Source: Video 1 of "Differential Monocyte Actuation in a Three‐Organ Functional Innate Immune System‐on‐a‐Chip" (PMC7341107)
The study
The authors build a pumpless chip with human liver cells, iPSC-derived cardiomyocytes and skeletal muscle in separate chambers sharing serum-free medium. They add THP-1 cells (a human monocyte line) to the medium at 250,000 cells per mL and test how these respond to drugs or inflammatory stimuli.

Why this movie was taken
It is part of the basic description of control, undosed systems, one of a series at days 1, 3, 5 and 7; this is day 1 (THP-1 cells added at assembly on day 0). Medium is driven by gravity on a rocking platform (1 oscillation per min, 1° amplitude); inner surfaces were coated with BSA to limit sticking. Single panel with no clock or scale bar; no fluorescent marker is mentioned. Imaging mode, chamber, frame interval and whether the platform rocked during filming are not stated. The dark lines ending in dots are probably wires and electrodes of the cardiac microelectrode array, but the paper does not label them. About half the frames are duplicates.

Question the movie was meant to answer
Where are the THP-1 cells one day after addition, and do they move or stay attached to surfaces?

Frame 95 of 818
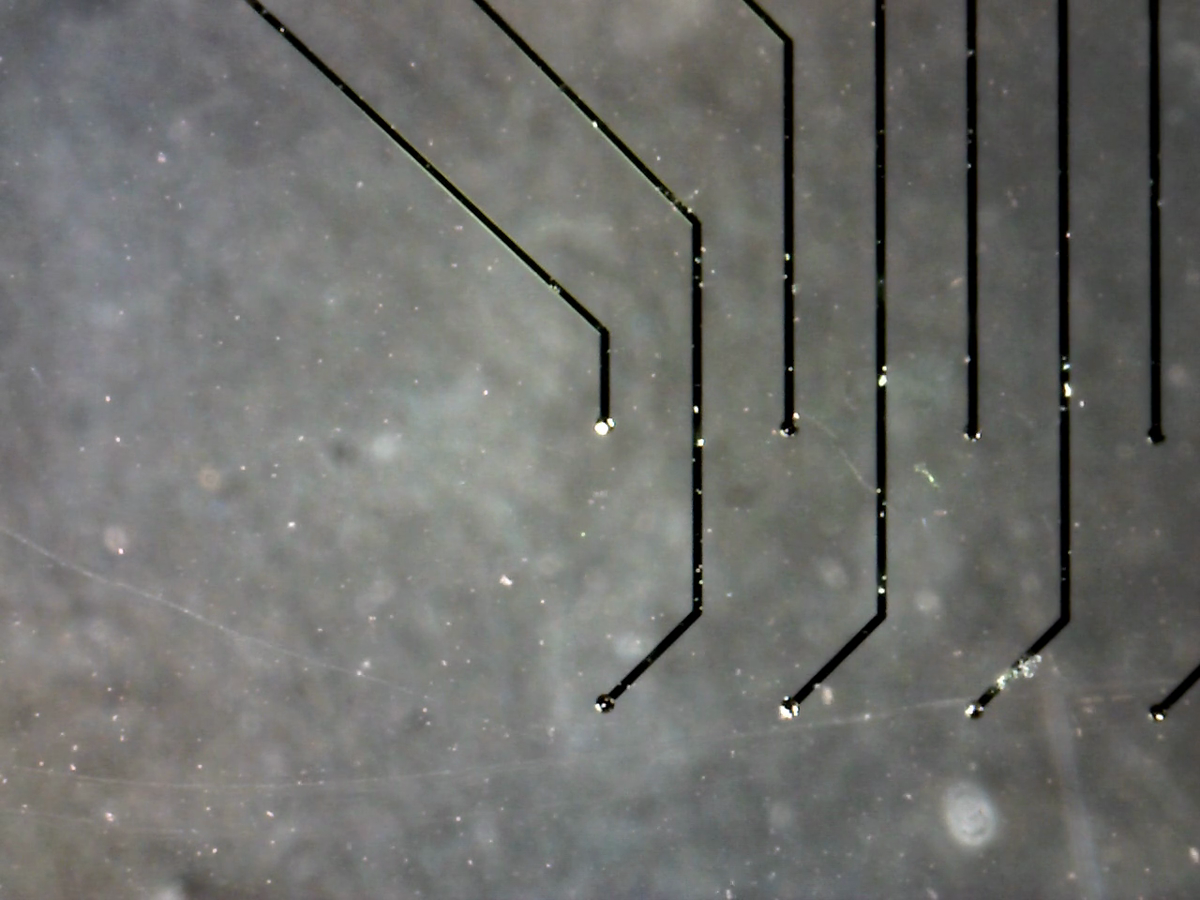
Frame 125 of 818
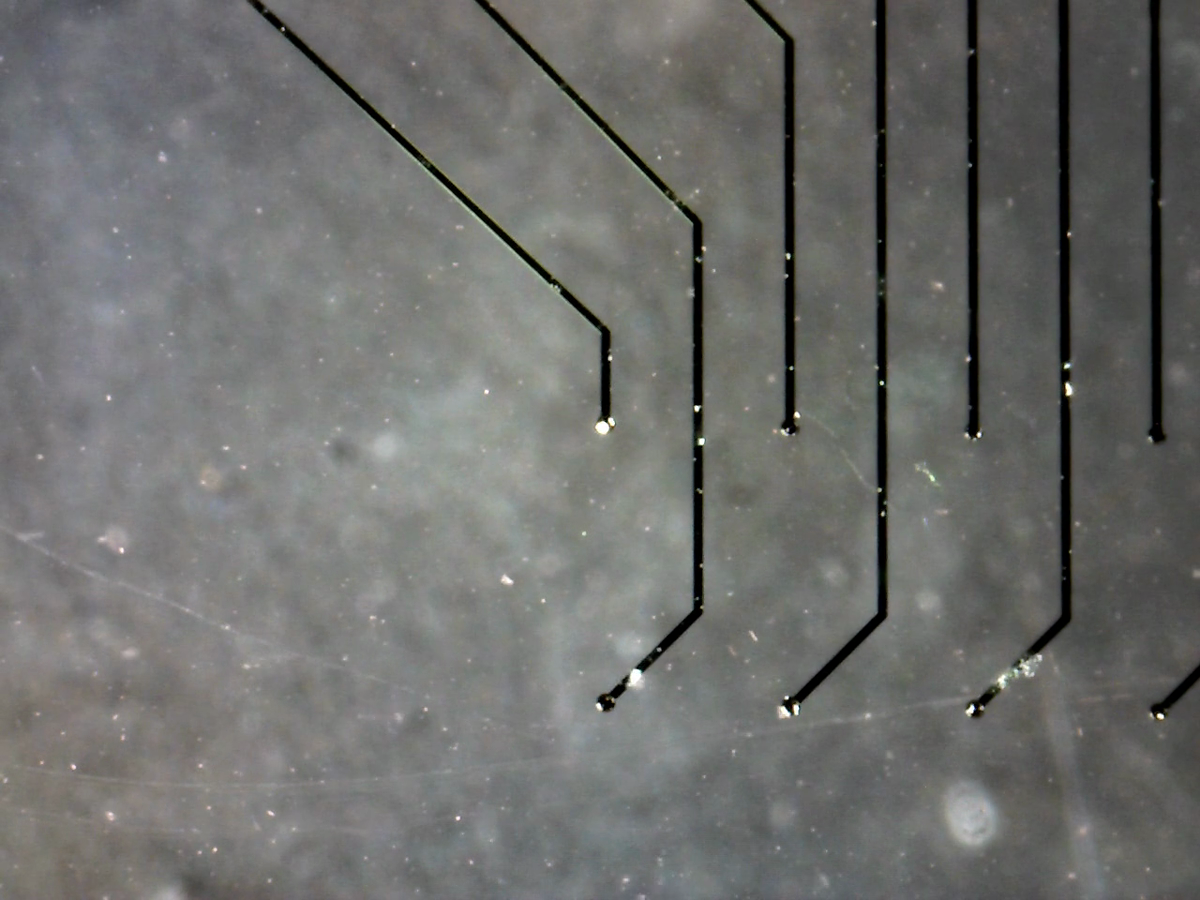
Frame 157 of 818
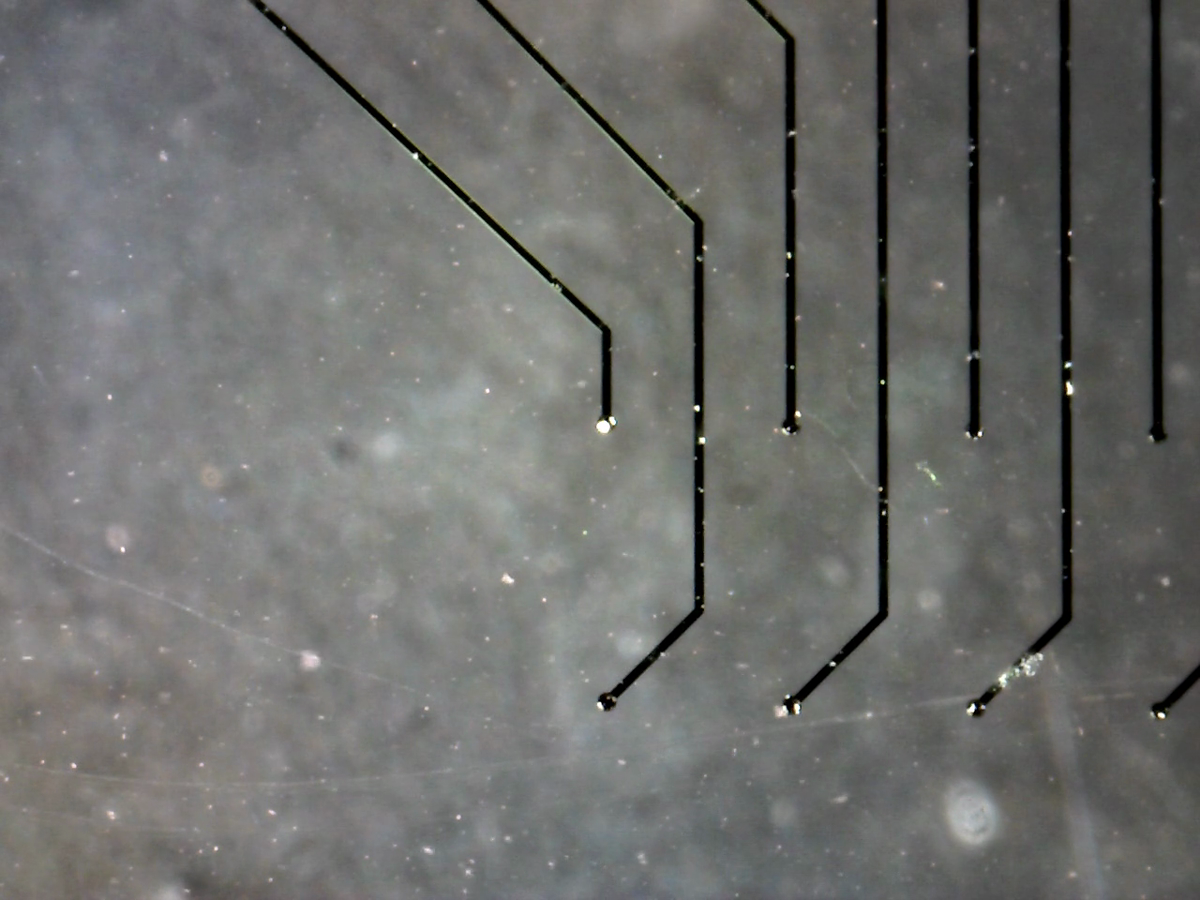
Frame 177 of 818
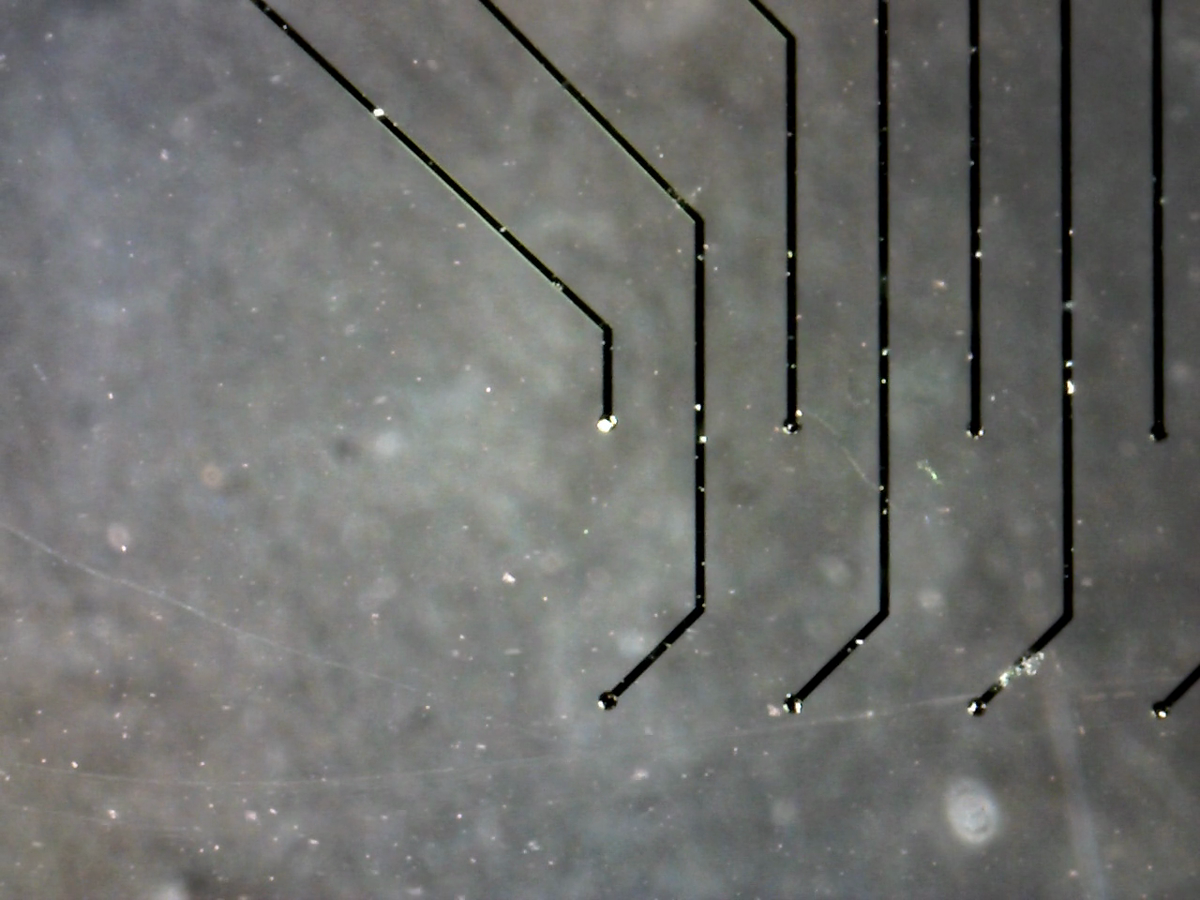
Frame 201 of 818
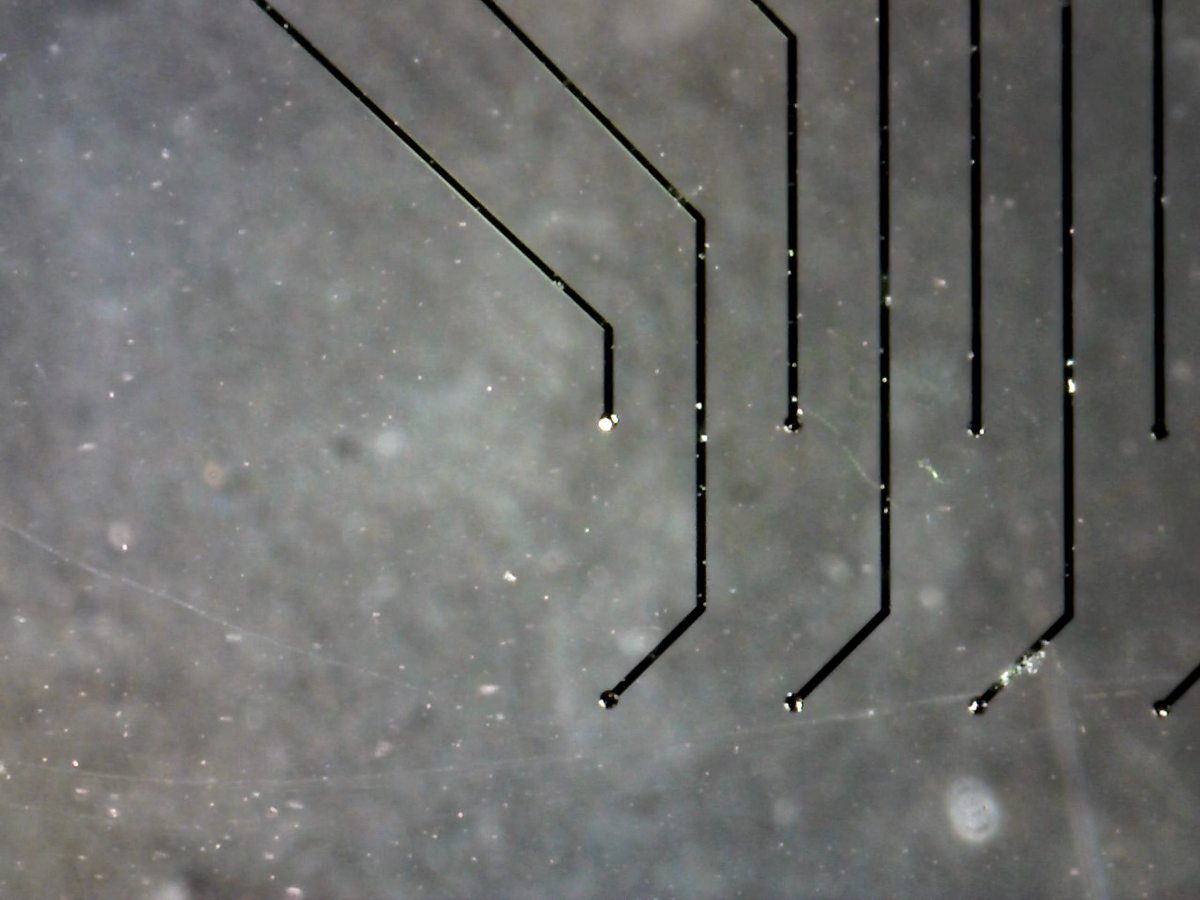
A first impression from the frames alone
Anchored body turns over with a repeatable, direction-dependent delay. Seen: the body turns near 117 and again near 685-691 after outward reversals (about 38 and 606), but near 373 after the inward reversal (about 338). The delays are about 79, 79-85 and 35 frames. The two outward delays nearly match one full cycle apart, and the inward one is less than half as long. Inference: either the anchorage or lying position is asymmetric, for example one side pressed or stuck to the floor until drag peels it up, or the outward current builds more slowly. A second anchored body (turns near 83, 373 and 623; delays about 45, 35 and 17) lacks this pattern, so flow alone may not explain it. The turn could serve as an in-place gauge of near-floor drag and weak adhesion.

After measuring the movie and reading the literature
Stuck speck flips with flow, unevenly between directions
A speck stuck to the chip floor flips over when the slow back-and-forth current reverses, completing both outward flips at about twice the current of its one inward flip, but the two outward flips were not alike because another particle appeared to join it before the second.

The tests that would settle this claim, many cycles and changed tilt, cannot be run: the movie holds two outward turns and one inward turn of this body, and the other movies give at most one turn each way.

The movie shows a chip floor under a slow current that reverses twice a cycle, near frames 41, 335 and 611. Most particles travel with it. Some bright objects stay held and lie to one side or the other with its direction. The body in question is one of them.

It does turn. It has a steady pose for each flow direction, its centre moving about 12-18 pixels, with turns at 113-121, 365-377 and 634-697. Half-switch delays are 78, 38 and 76 frames, so the reader's numbers hold. The turn is not only a tilting reflection: the snap takes a few frames while drift is slow, the outline rotates, and a neighbouring spot stays still.

The two outward turns are not the same event. Near frames 571-580 a small particle drifts into the body and its outline changes. The next outward turn begins about 25 frames after reversal, pauses upright from 667 to 685, and ends by 697. The first waited about 75 frames and then went over at once. The match of delays may be chance.

The directional difference stands for this body. With the body masked, nearby particles moved at 3.0-3.15 pixels per two frames at the first outward turn, 3.1-3.5 when the second finished, and 1.35-1.43 at the inward turn. Against this, the second outward turn began at 1.36. The outward current builds faster, not more slowly.

Other bodies give a mixed answer. In 34 automatically filtered signals, outward delays in the two cycles correlated (Spearman 0.52, p = 0.0016), which favours body-specific drag, although only 12 of 34 agreed within 10 frames. Direction made no consistent difference: 12 were slower outward both times, 11 faster (p = 0.34). Four of 34 were more than 1.8 times slower outward both times. This corrects my earlier hand-picked set.

The paper says adhesion was minimal, yet its Figure 4 stills show cells and clumps on undosed arrays. Nothing read there reports turning. Threshold responses of tethered cells are known (PMC10032539), as is swinging of tethered filaments (PMC6523790). Seen: a held body turning at unequal currents. Untested: uneven anchorage, peeling and the body's identity. It is ordinary mechanics of a stuck particle.

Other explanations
1) Outward current builds more slowly: about 0.03. Against: the outward ramp is steeper (right half 0.057-0.062 against 0.036 px per 2 frames per frame).
2) Tilt-driven glint or focus change as sole cause: about 0.03. Against: the snap lasts a few frames while drift is slow; the centroid jumps; the outline passes through intermediate angles; a spot at about (925, 298) stays still. For: brightness changes several-fold, so part of the signal may be specular or focal.
3) Close match of the two outward delays is chance: about 0.5, compatible with the best explanation. For: particle joined before outward 2 and staged turn; a faint particle also passed near it at about 93-111 before outward 1. Against: outward delays do correlate across other bodies.
4) Active response of a living THP-1 cell: about 0.03. No marker, no evidence either way beyond the link to flow.
5) Shared outward/inward asymmetry of all bodies: not supported by delays in the automatic set (median 25, 19, 24 frames; Wilcoxon p = 0.34; 12 of 34 slower outward in both cycles, 11 of 34 faster). By speed at turn it is borderline (p = 0.06; 18 of 34 higher outward twice, 8 lower). My hand-picked 25 had given p = 0.016. About 0.15 that it contributes.

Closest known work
Nearest opened: PMC10032539 (passages), Trypanosoma cruzi held by membrane tethers. Same: an anchored cell responds above a threshold shear, reversibly, and its attachment point can move. Differs: flow pulses, not reversal; no turnover delay.
PMC6523790 (passages), simulated polymer in oscillatory shear. Same: anchored object swings to and fro, nonlinear at strong shear. Differs: both ends fixed, polymer scale, no directional delay.
PMC6274349 (passages), adhered filamentous E. coli align with steady flow; no reversal.
Openings only: PMC5349612, rotation tracking of rolling cells; PMC4256016 and PMC4928115, yielding tethers and neutrophil tethers.
What is left as new: only that one anchored body in a rocking organ chip turned at about twice the current one way as the other. Seven searches found no report of this; that is a limited search.

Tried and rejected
Slower outward ramp and glint or drift as sole cause: rejected.
Corrected: my first 25 bodies were chosen by eye from plots and gave a weak outward-outward correlation (0.35, p = 0.08, with this body included) and a directional p of 0.016. The automatic filter (35 of 53 candidate signals passed, this body included) gave 0.52 (p = 0.0016) without this body, and no directional difference in delay (p = 0.34). I use the automatic set. It has limits: some neighbouring signals may be the same body counted twice, a few passed with near-zero or negative delays, and speed was measured per half-field, so local flow differences could produce part of the correlation.
Second body at (699, 442): 45, 34, 12, as the reader said, not repeatable.
Unmasked local speeds in a check were contaminated by the body at 657-689 and are replaced by a check. A check returned no output and was redone.

